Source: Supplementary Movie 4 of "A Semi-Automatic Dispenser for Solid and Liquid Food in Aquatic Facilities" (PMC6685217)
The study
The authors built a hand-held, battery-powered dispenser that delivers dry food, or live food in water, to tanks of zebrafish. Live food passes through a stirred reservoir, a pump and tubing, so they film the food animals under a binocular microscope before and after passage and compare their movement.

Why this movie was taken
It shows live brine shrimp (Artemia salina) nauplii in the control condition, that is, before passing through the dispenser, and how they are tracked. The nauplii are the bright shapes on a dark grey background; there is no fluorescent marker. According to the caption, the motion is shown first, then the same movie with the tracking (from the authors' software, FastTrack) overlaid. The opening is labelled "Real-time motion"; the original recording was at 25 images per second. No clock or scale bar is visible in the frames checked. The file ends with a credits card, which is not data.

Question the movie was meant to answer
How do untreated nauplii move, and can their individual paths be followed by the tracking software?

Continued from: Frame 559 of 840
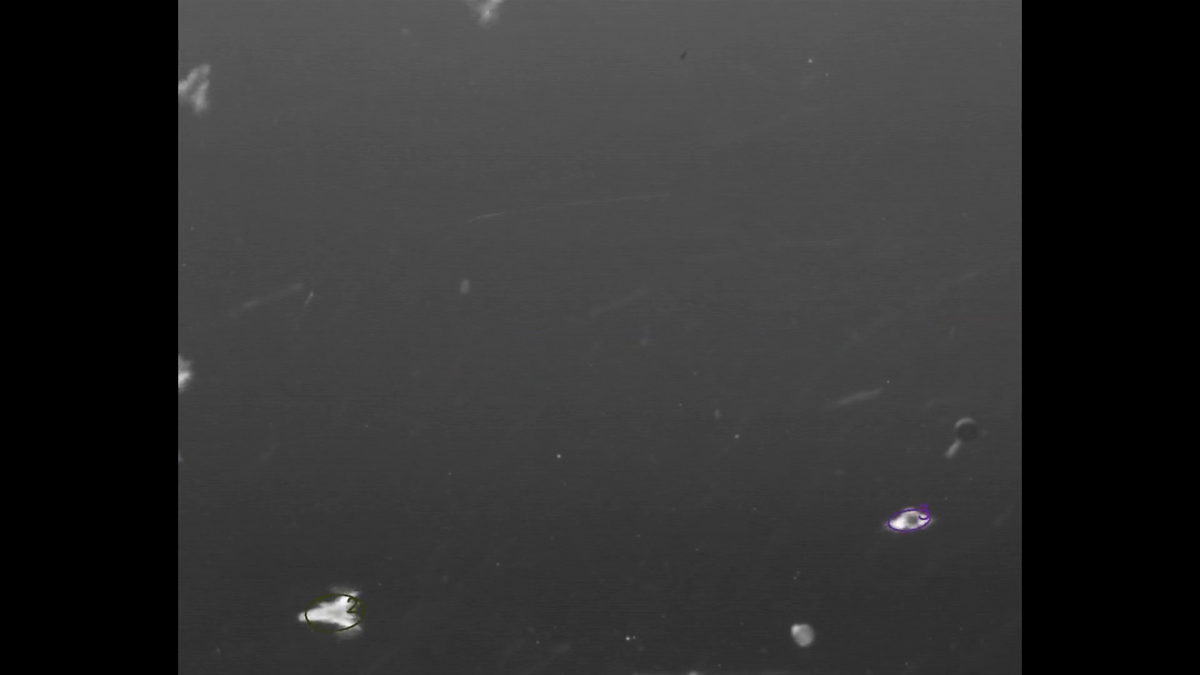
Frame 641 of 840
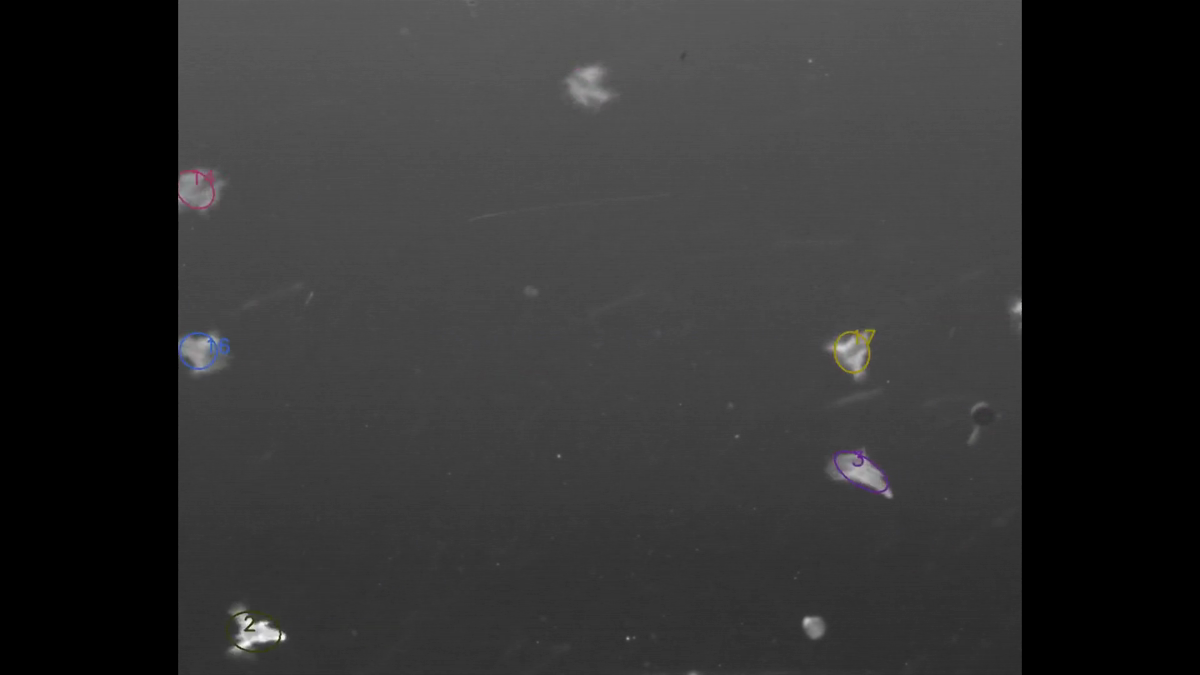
The nauplii keep rowing hard, and one of them is by far the fastest swimmer in view. The larva on track 5 comes in from the upper edge and rounds a full counter-clockwise circle about four body lengths across at roughly six body lengths per second, as expected if strong thrust is only slightly unequal. It passes directly over a faint particle that had only been creeping, and the particle reappears about three-quarters of a body length further along the larva's course, so it was carried by contact or by water dragged along with the limbs.

The track 2 larva shows the opposite use of thrust. It spins clockwise through about two and three-quarter turns in 2.6 s while staying within roughly one and a half body lengths, then stops and swings back by about a quarter turn. This is the reverse of its earlier counter-clockwise loops, so a permanent one-sided limb defect is unlikely.

Track 3 overlaps the ringed object, turns back at the field edge and keeps its number. Another larva swims in from the upper edge and is labelled only once its image brightens. The label 5 larva, often unlabelled on its circuit, can be followed to its meeting with track 16; they briefly merge, and 16 keeps its number as the other leaves at the edge.

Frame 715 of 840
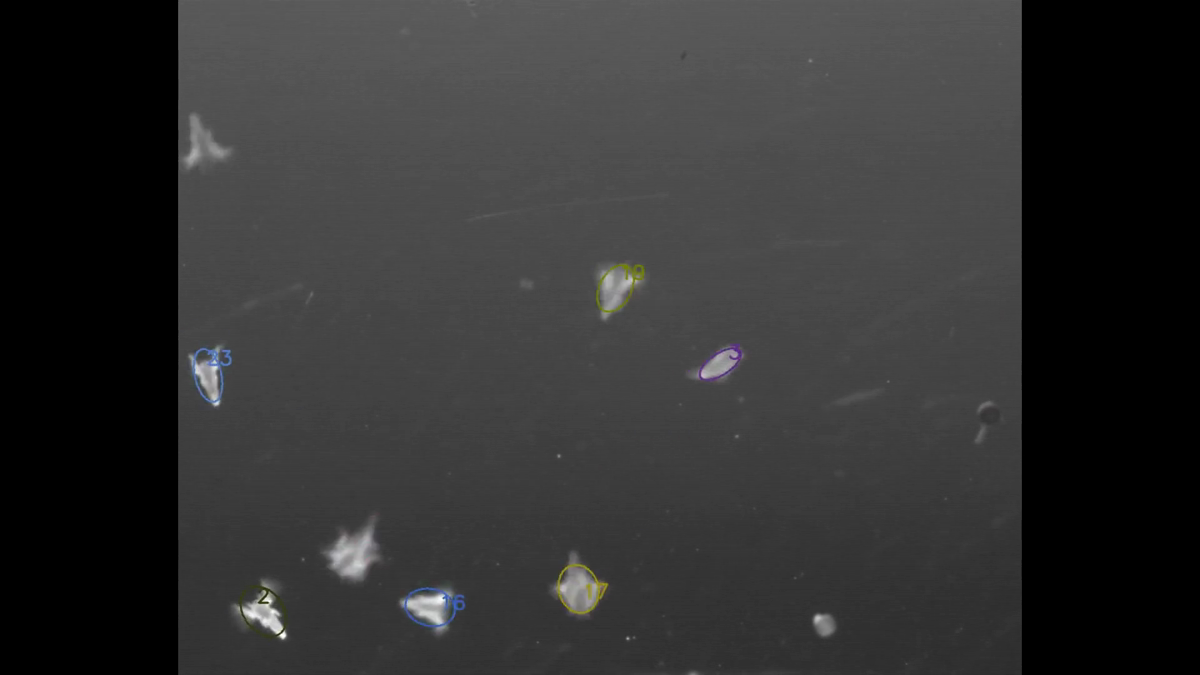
The track 2 larva stops looping, which supports turning in bouts rather than a fixed limb defect. Its trunk drifts slowly through about 65° and then holds, without any hidden reversal, while its body moves at no more than about half a body length per second. Its limbs are still held out, so the antennae probably beat with little net thrust, or the larva rests. As larva 14 passes within a body length, its trunk swings by about 35° and partly back; a push from that neighbour's wake or its own stroke could do this.

The other nauplii keep travelling. Larvae 3 and 17 pass almost in contact and swim on separately, with consistent labels; 17 then continues at about three to four body lengths per second, curving clockwise.

Close encounters interrupt tracking without visibly scrambling it. Larva 16 overlaps newcomer 23: the pair briefly loses both labels, then shares one ellipse marked 23 for a few views, and separates with the brighter animal still 23 and the dimmer still 16. Label 14 blinks off repeatedly when its larva blurs, but returns on the same animal, so these are gaps in detection rather than an identity swap.

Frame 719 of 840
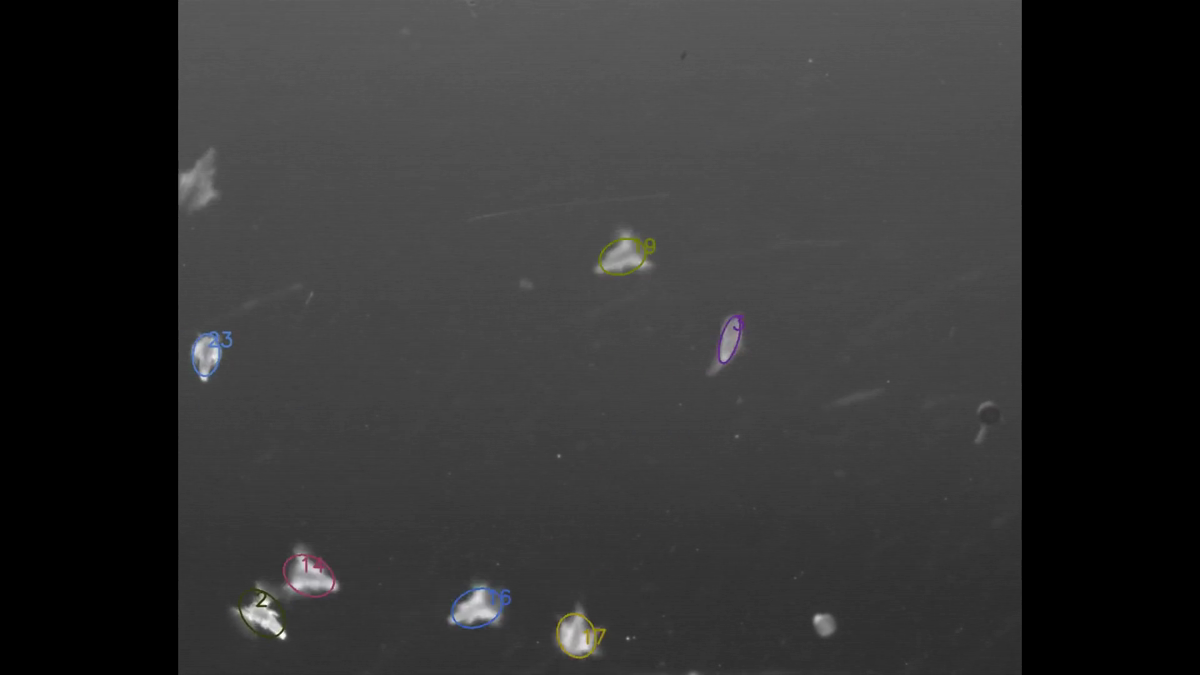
The nauplii are converting antennal strokes into head-first advance, and one stroke may be partly visible here. The larva on track 23 first holds its limbs spread at the head end while its body stays nearly still. It then becomes compact and shifts forward by about a third of a body length, trunk trailing. This fits antennae sweeping back in a power stroke, though pitching could also shorten the outline.

Larvae 16 and 17 advance most of a body length, while larva 3 turns about 35° with its head swinging more than its trunk tip, again suggesting uneven thrust at the head. The track 2 larva still holds its place with its limbs out.

The blurred neighbour whips its trunk through roughly 75°, travels about a length and sharpens, probably on entering focus. It then regains label 14, the number it carried before blurring, while 16 stays on the departing larva, so FastTrack has bridged a short gap without swapping the two.

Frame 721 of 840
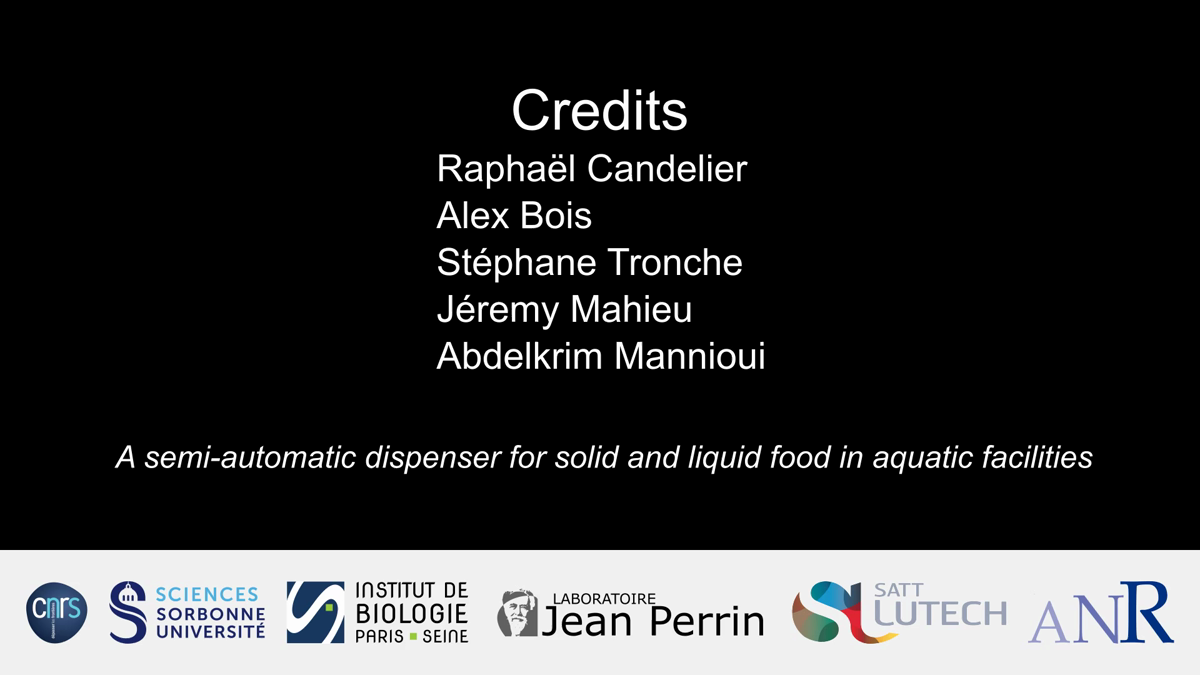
The recording of the nauplii has ended and the credits card follows, so this interval shows no new behaviour; the animals' disappearance is an edit, not a response. In the last view, the larvae still have varied headings and several hold their limbs out, with no sign that the group had stopped swimming. FastTrack labels seven of them but not the one cut by the field edge, nor the inert cyst-like body.

Taken together, the untreated larvae row actively, mixing travelling runs of about three to six body lengths per second with tight turns in either sense and near-stationary bouts, probably by varying the balance of thrust between their antennae. Individual paths can be followed over long stretches and through close encounters, but edges, defocus and overlaps leave gaps. This is a usable baseline for speed and turning, but it cannot show whether the dispenser harms the larvae; that needs the after-passage recording.

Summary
Brine shrimp nauplii row with their large second antennae while the limbless trunk trails. In other work, newly hatched Artemia swim at a Reynolds number near 2, where viscosity still dominates (PMC12893912), so sustained travel needs continued beating. At frame 75 (about 3 s at 25 images per second) the larvae appear intact, with limbs spread and no common heading. They then travel and reorient independently. A cyst-like body and a faint particle mostly creep, so the larvae's motion is active swimming rather than drift.

The leftmost larva, later track 2, circles clockwise for about two turns (frames 75–135), then reverses and loops counter-clockwise almost in place until about frame 420, its turns shortening from about 3.5 to 1.4 s. It nearly halts until about 480, runs head-first at up to nearly five body lengths per second, spins clockwise for about two and three-quarter turns (559–625), and then roughly holds its heading to the end. Uneven left-right thrust probably causes the turns, though body tilt contributes to the changing outlines. Other larvae mix runs, loops and pauses. Swimming persists until the recording ends, just before frame 721.

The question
This movie answers largely. Untreated nauplii swim along curved, individual courses, typically at 1.5–3.5 body lengths per second, with one sustained at about six (frames 517–553 and 557–625), plus tight turns and near-stationary bouts. Without a scale bar, absolute speed is unknown, and individual strokes are unresolved.

FastTrack follows well-focused larvae for long stretches: tracks 2 and 3 keep their numbers from early in the tracked section to its end. It loses animals at edges, out of focus or overlapping, and labels the fastest larva in under half of the sampled views, which could bias mean speed downward. In the encounter of larvae 16 and 23 and through the gaps in label 14 (frames 675–719), the numbers return to the same animals, so no identity swap is seen there. The tracked section continues the recording rather than replaying it, so early paths cannot be checked against the overlay. Dispenser harm is untestable here.

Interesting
First, one larva reverses its turning sense, from clockwise to counter-clockwise near frame 137 and back to clockwise after frame 500, with pauses and a run between. This argues against a fixed limb defect and suggests a search-like pattern based on changing antennal balance, or a body that rolls over and mirrors a constant bias. I am confident of the reversals, less so of their cause. High-speed filming from two angles could measure each antenna's stroke and separate the two.

Second, larvae loop persistently in either sense, even side by side: at frames 157–239 the leftmost turns counter-clockwise while its neighbour turns clockwise. A swirl or a common response to light is therefore unlikely to set the sense. The lower-left larva then curves counter-clockwise for over four turns (frames 287–451), so the bias can last many seconds. Tracking many larvae could show how long each keeps its sense and what triggers a reversal.

Third, a fast larva passing over a faint particle leaves it about three-quarters of a body length further on (frames 577–587), and the piece beside the ringed object swings round as track 3 passes. Rowing may drag water along, which might affect feeding or neighbours. I am confident of the displacements, but direct contact is quite possible. Tracer beads and particle-image velocimetry could map the flow.

